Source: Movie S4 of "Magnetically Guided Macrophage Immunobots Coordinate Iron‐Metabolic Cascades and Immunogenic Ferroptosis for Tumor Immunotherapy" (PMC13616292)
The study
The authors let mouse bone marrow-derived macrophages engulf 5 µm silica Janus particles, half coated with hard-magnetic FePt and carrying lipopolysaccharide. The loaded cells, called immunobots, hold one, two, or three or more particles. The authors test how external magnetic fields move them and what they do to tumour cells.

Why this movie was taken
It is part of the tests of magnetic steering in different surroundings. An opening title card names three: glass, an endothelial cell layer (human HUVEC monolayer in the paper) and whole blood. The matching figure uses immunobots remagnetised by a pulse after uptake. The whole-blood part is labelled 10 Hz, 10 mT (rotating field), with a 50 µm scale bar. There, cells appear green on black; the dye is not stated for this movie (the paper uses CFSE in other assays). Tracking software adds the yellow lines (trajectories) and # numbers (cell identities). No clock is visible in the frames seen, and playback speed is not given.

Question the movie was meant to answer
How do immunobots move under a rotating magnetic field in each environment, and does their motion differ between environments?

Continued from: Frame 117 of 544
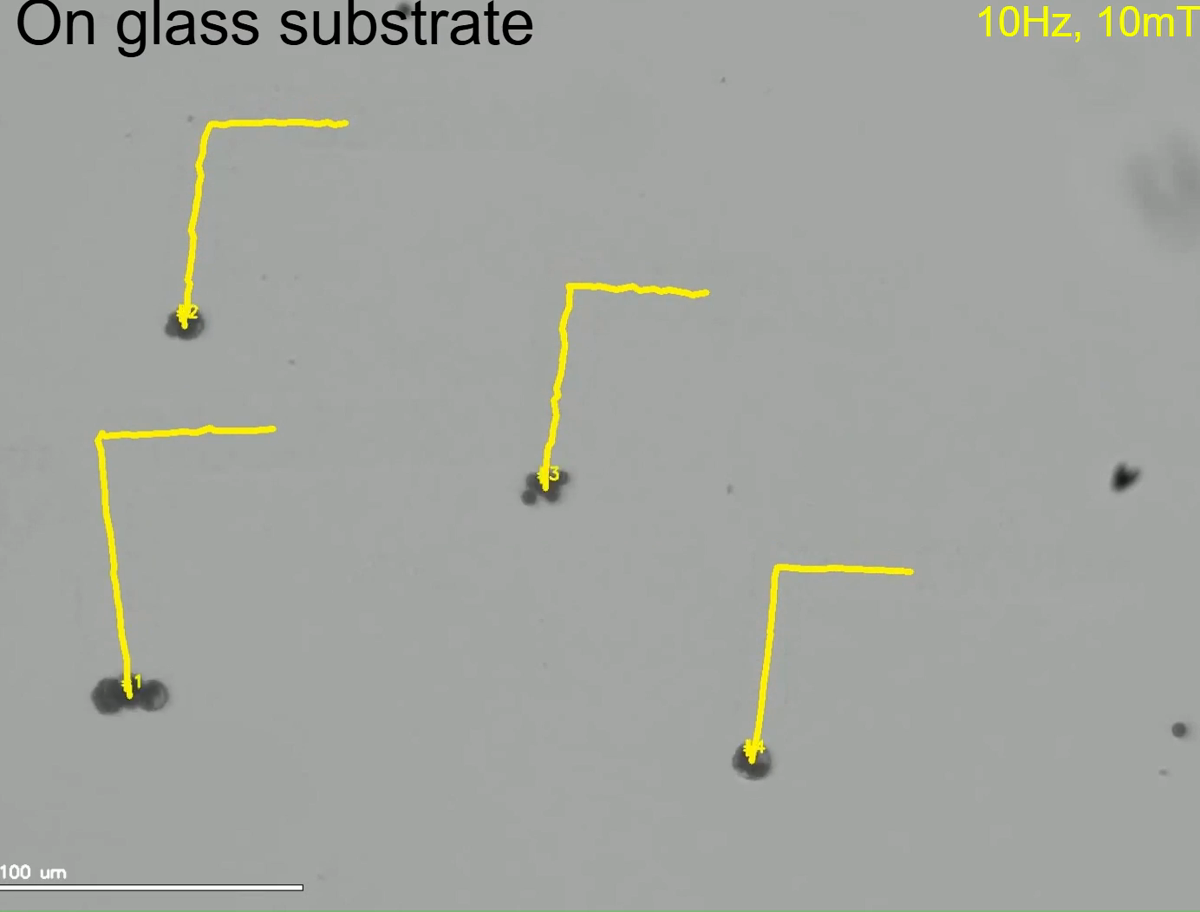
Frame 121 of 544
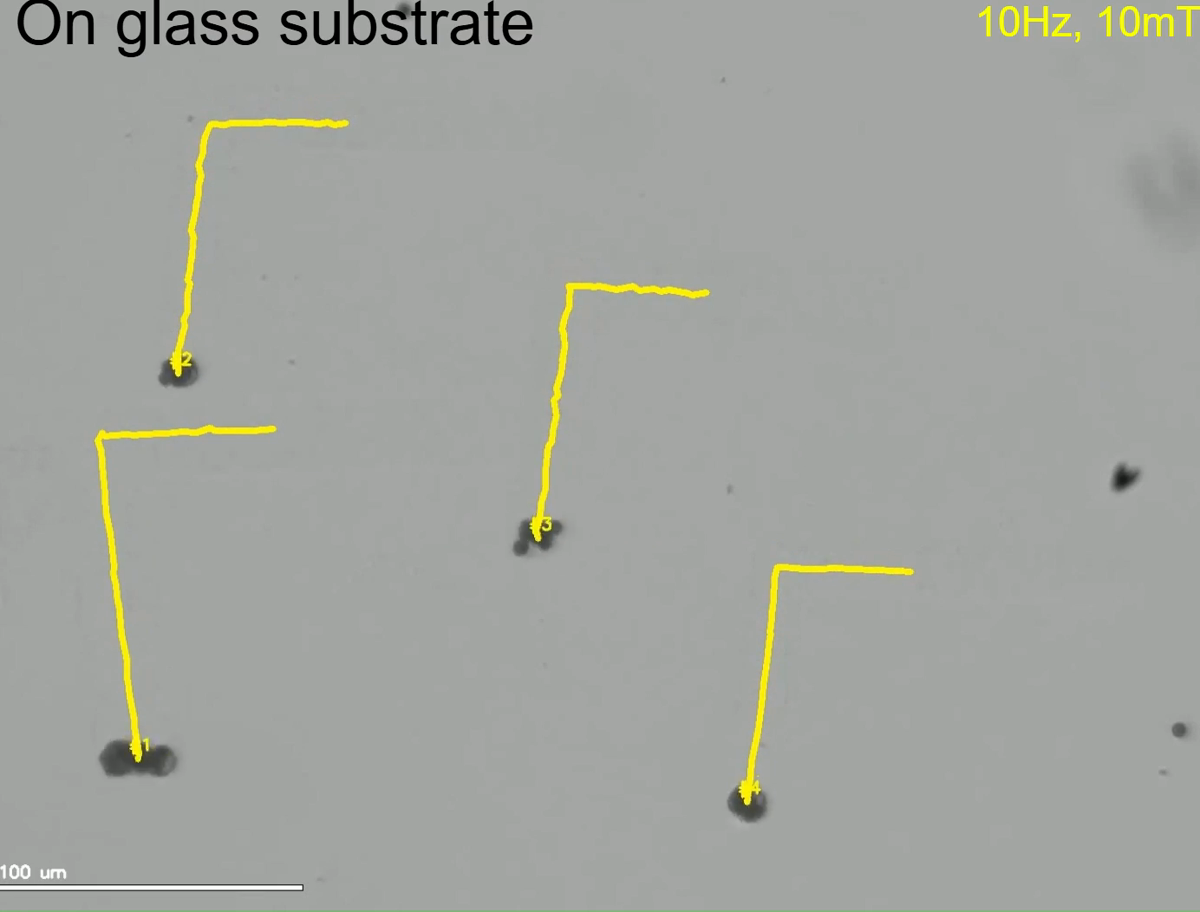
The immunobots roll on at the same heading, still turning together. #1 swings its pale, ring-bearing lobe to the leading side and then back out of view, while #3 exchanges its small round lobe for a branched outline; #1, #2 and #3 then regain nearly their starting views together, as in earlier intervals. This repetition supports a shared field setting their phase.

It also limits their grip. Returning to the same view needs at least one full turn, which without slip would carry #2, about 12 µm across, some 37 µm; it advances only about 16 µm. Midway, #3 moves about 8 µm with its pose nearly unchanged, probably hiding another turn, so slip may be larger still. Such slip is expected if the bodies ride on a thin fluid layer, as cell-free microrollers do (PMC10290129), and it suggests that macrophage adhesion to the glass is weak here.

#1 covers about 21 µm, #3 about 17 and #4 about 14, slowest again, so its earlier surge was temporary. Every lobe stays attached, so cargo and cell contacts survive repeated turning.

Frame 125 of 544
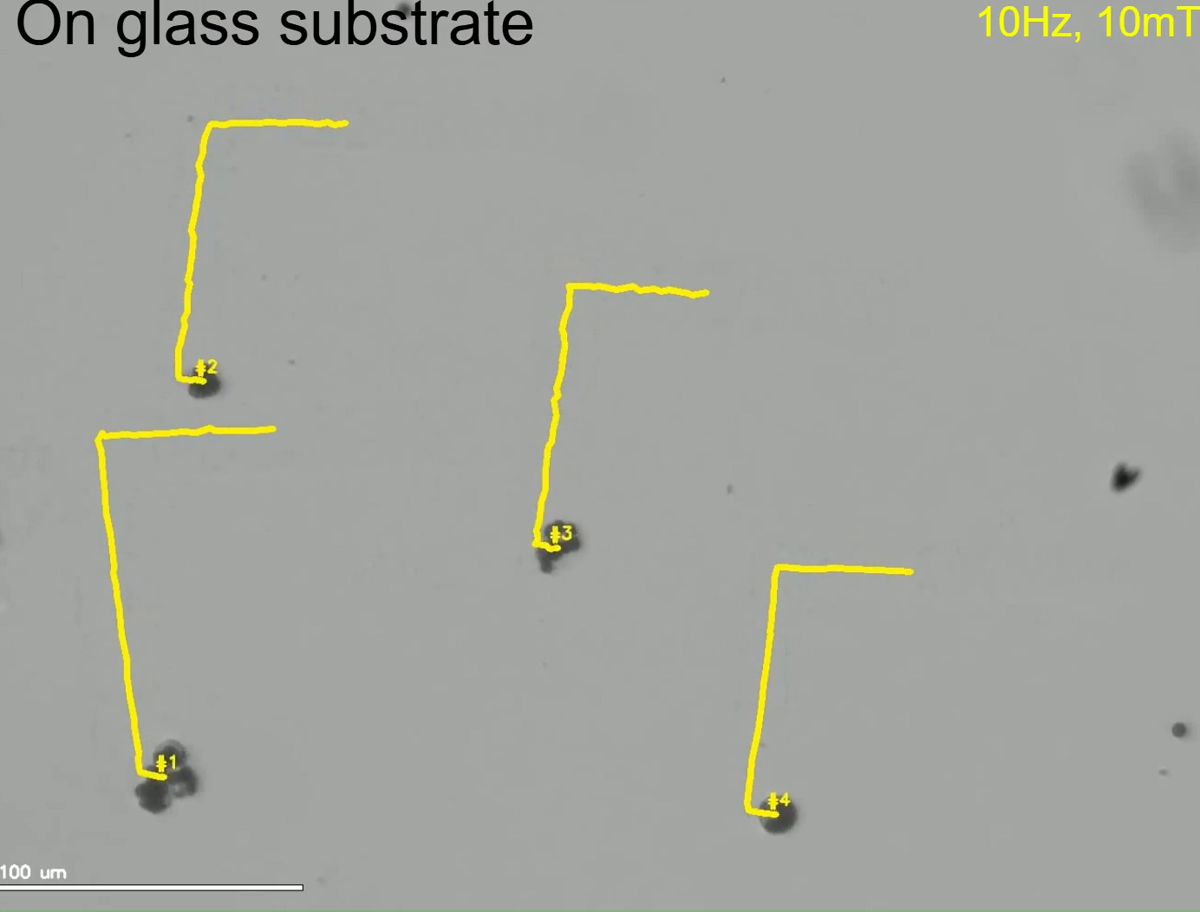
The immunobots have been steered a second time, and all four turn roughly 90° together onto a heading almost opposite to their first leg. The background specks stay still, so the operator has probably redirected the field's rotation axis again.

Cluster #1 shows how the bodies follow. Its long axis lies across the old path, passes through an oblique pose, then lies across the new one, with the pale round cell on the same flank of travel throughout. The torque thus pivots the joined macrophages as a unit to realign with the new axis, before the ring-bearing lobe swings out on the leading side. #3 likewise keeps its small round lobe, probably a silica particle, on the same flank while it swings from leading to trailing. For one step a narrow gap opens between this lobe and #3, and the lobe shows a bright, lens-like centre before touching again, so it is probably held loosely at the surface.

After the turn the four cover similar distances, roughly 7 to 10 µm, with #3 the least. #1 has lost its lead, perhaps because pivoting costs a long cluster traction, though this stretch is short.

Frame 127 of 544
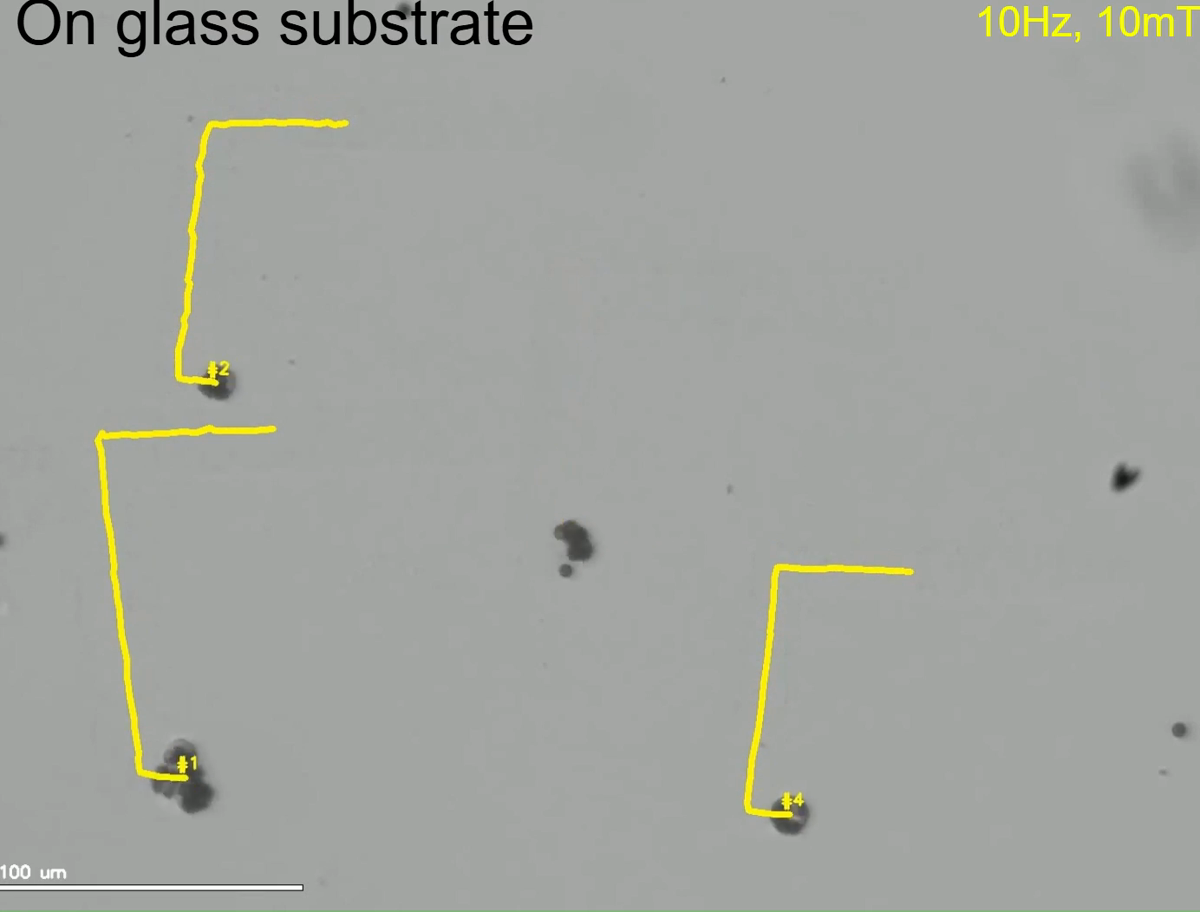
The third immunobot holds part of its load only loosely. The small round lobe that stayed on one flank of #3 through repeated turns has a clear gap between it and the body again, and the gap persists as both move. At about 5 µm wide it is probably a silica particle, briefly showing a bright, lens-like centre, so it is probably attached at the surface and not wrapped deep inside. It is not being left behind: it advances about as far as #3, whereas the loose particle of similar size seen on the first leg moved several times more slowly than the immunobots. A membrane tether too thin to see, or attraction between FePt caps, probably holds it. The lost trajectory of #3 is probably a tracking failure.

In cluster #1, the dark lobe swings from trailing to leading while the ring-bearing lobe ends up trailing, about half a turn, yet the pale cell advances only about 4 µm. #2, #3 and #4 also gain about 4 to 5 µm, so #1's larger size again brings no clear lead.

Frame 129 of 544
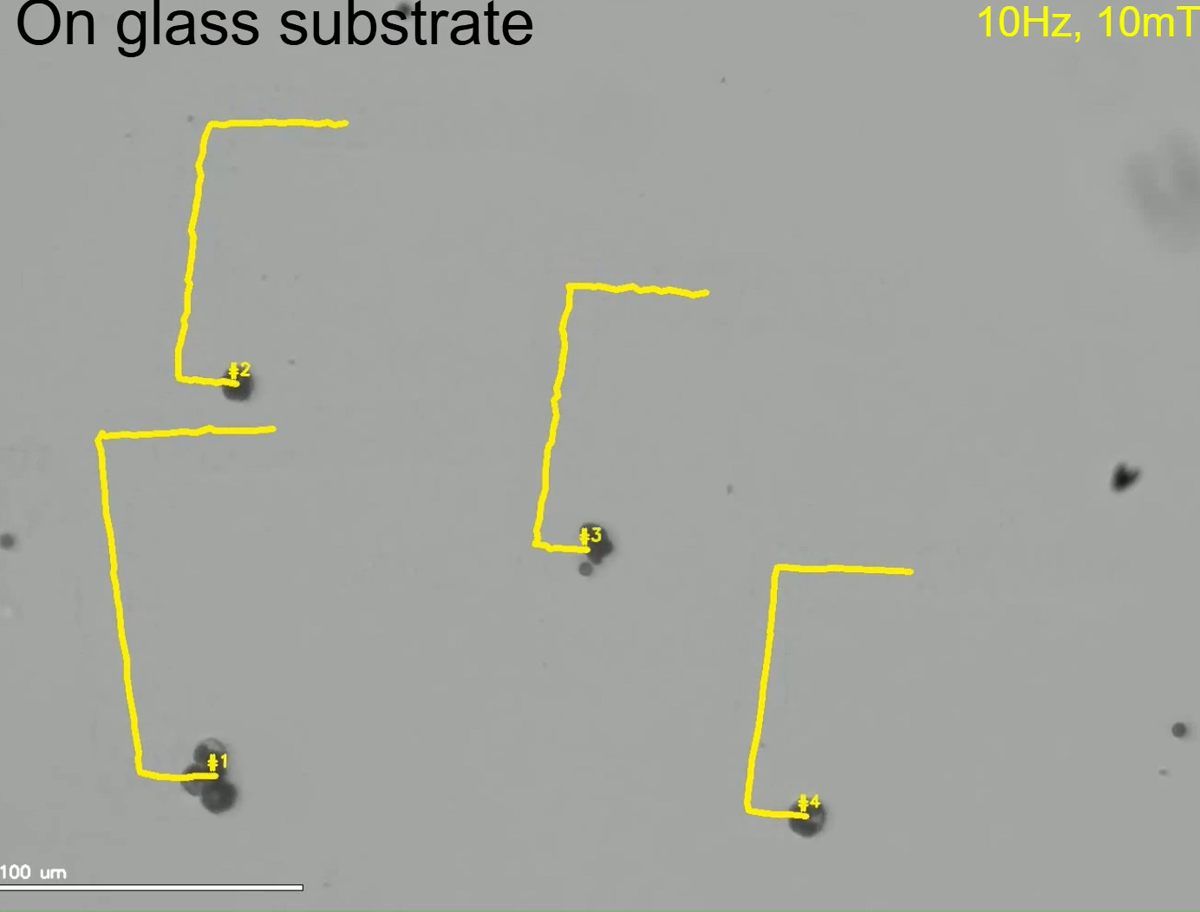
The third immunobot keeps its loosely held cargo. Its small round lobe stays on the same flank, nearly regains contact with a neighbouring lobe as #3 opens, and advances about 6 µm, matching the body. This again favours a thin tether or magnetic attraction between FePt caps over a free particle, which would probably roll more slowly.

Opened out, #3 resembles a loop of several lobes, each about 5 µm wide, around a pale gap, before becoming compact again. A single rounded macrophage should not show such an opening, so #3 may be largely clustered particles with little cell body, or small joined cells.

Cluster #1 goes edge-on, then shows its ring-bearing lobe trailing again, as expected for continued rolling about its long axis. It advances about 8 to 10 µm, against about 6 to 7 for the others, a modest lead regained after the turn. All four hold the new heading.

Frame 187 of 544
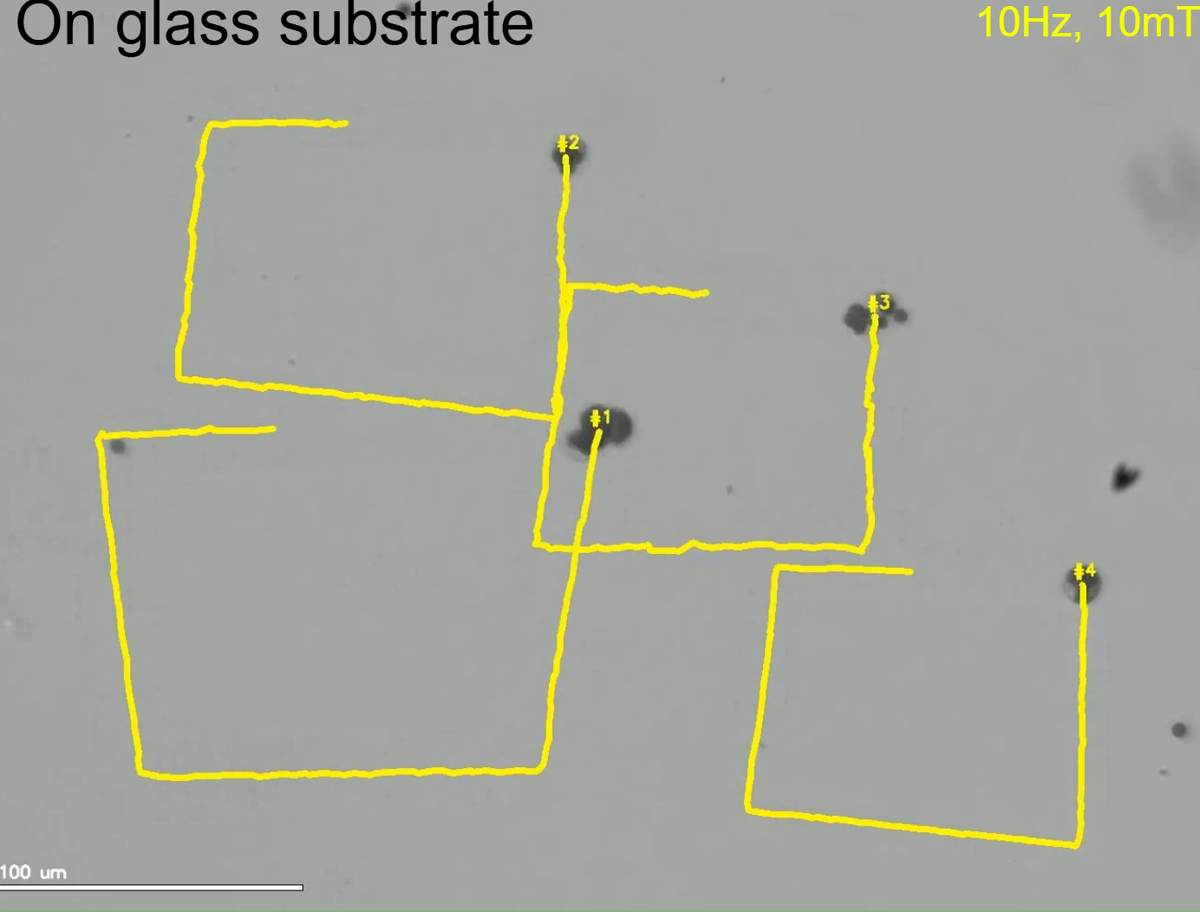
The immunobots have been steered a third time: after a long straight run, all four turn roughly 90° together and now travel nearly opposite to their second leg, so the magnetic drive still sets direction reliably.

A small round body about 5 µm wide, probably a loose Janus particle, makes the same turn but covers only about 65 µm, while another stays still, presumably stuck. Here #1 covers about 220 µm, #2 about 190, #4 about 175 and #3 about 170. A slower small roller supports the effect of radius and strengthens the case that #3's small lobe is held to the body.

Yet #3 opens to about 20 µm across and is slowest on the new leg, so a loose, gappy cluster probably converts torque to travel poorly. Cluster #1 pivots as a unit, keeping its pale cell on the same flank, but its sideways drift reverses after the turn, weakening my lopsided-shape explanation.

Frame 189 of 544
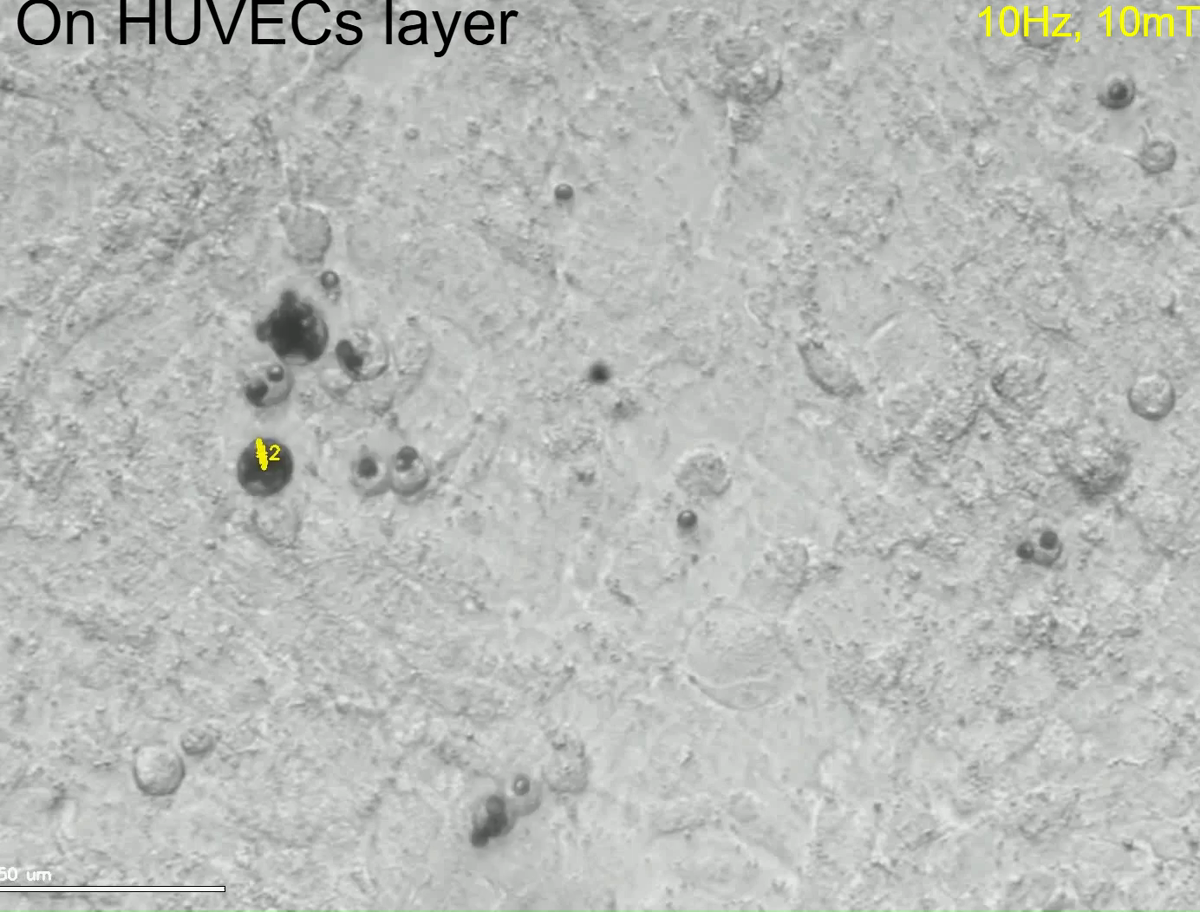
The glass run ends with a fourth shared turn: all four immunobots swing roughly 90° back toward their first heading, nearly closing a box. Cluster #1 pivots with its pale cell back in view, so one field command still reorients every body.

The system is now a different set of immunobots on a HUVEC layer, a granular, uneven living surface that replaces smooth glass. Many macrophages stay round, about 10 to 12 µm across, with one or two dark bodies about 5 µm wide inside their outlines, which fits engulfed particles, though a top view cannot exclude attached ones. A larger, nearly opaque body probably carries many, while small dark spheres outside cells are probably loose particles. Pale round cells may be unloaded macrophages or rounded endothelial cells.

Only the new #2, dark and about 12 µm wide, has a track. It covers about 6 µm and is jagged, perhaps because adhesion, bumps or tracking jitter disturb rolling. One frame cannot yet compare pace with glass.

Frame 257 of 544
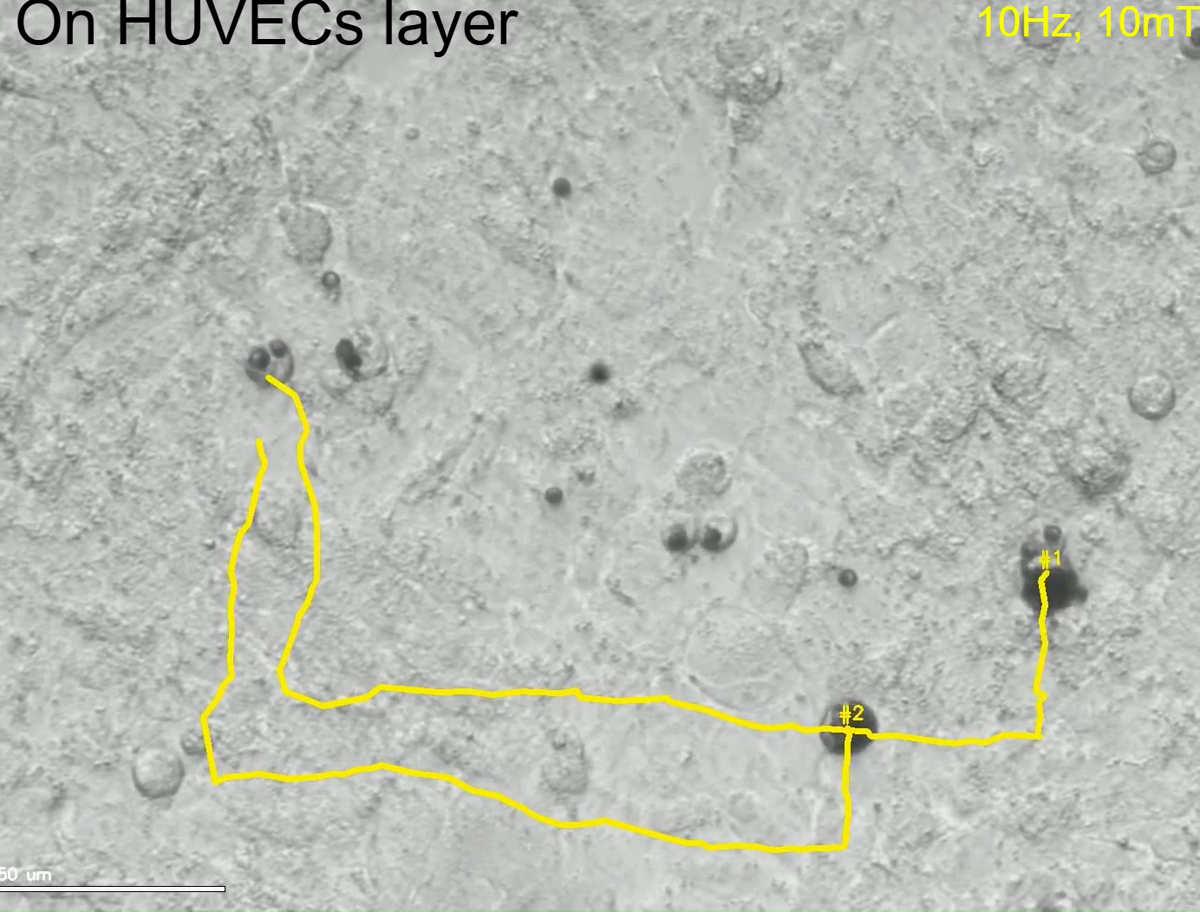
The endothelial layer slows some immunobots but still lets the heavily loaded ones roll under command: dark #1 and #2 make two shared 90° turns, covering roughly 270 and 240 µm. That is similar per frame to glass, if playback is equal. Both slant the same way on the middle leg, suggesting field direction, whereas unshared small kinks probably reflect bumps.

Two joined, lightly loaded macrophages pivot at each turn so their long axis stays across the path, as expected for rolling about it. They manage only about 90 µm and nearly stall beside a rounded, granular cell, probably an obstacle or sticky contact. One loose particle covers about 50 µm. Small size and low magnetic moment would both slow them.

A two-particle macrophage near the start shifts only about 5 µm, so adhesion or weak moment can defeat this torque. #1 ends against another nearly stationary loaded cell. Endothelial landmarks stay put, with no visible tearing.

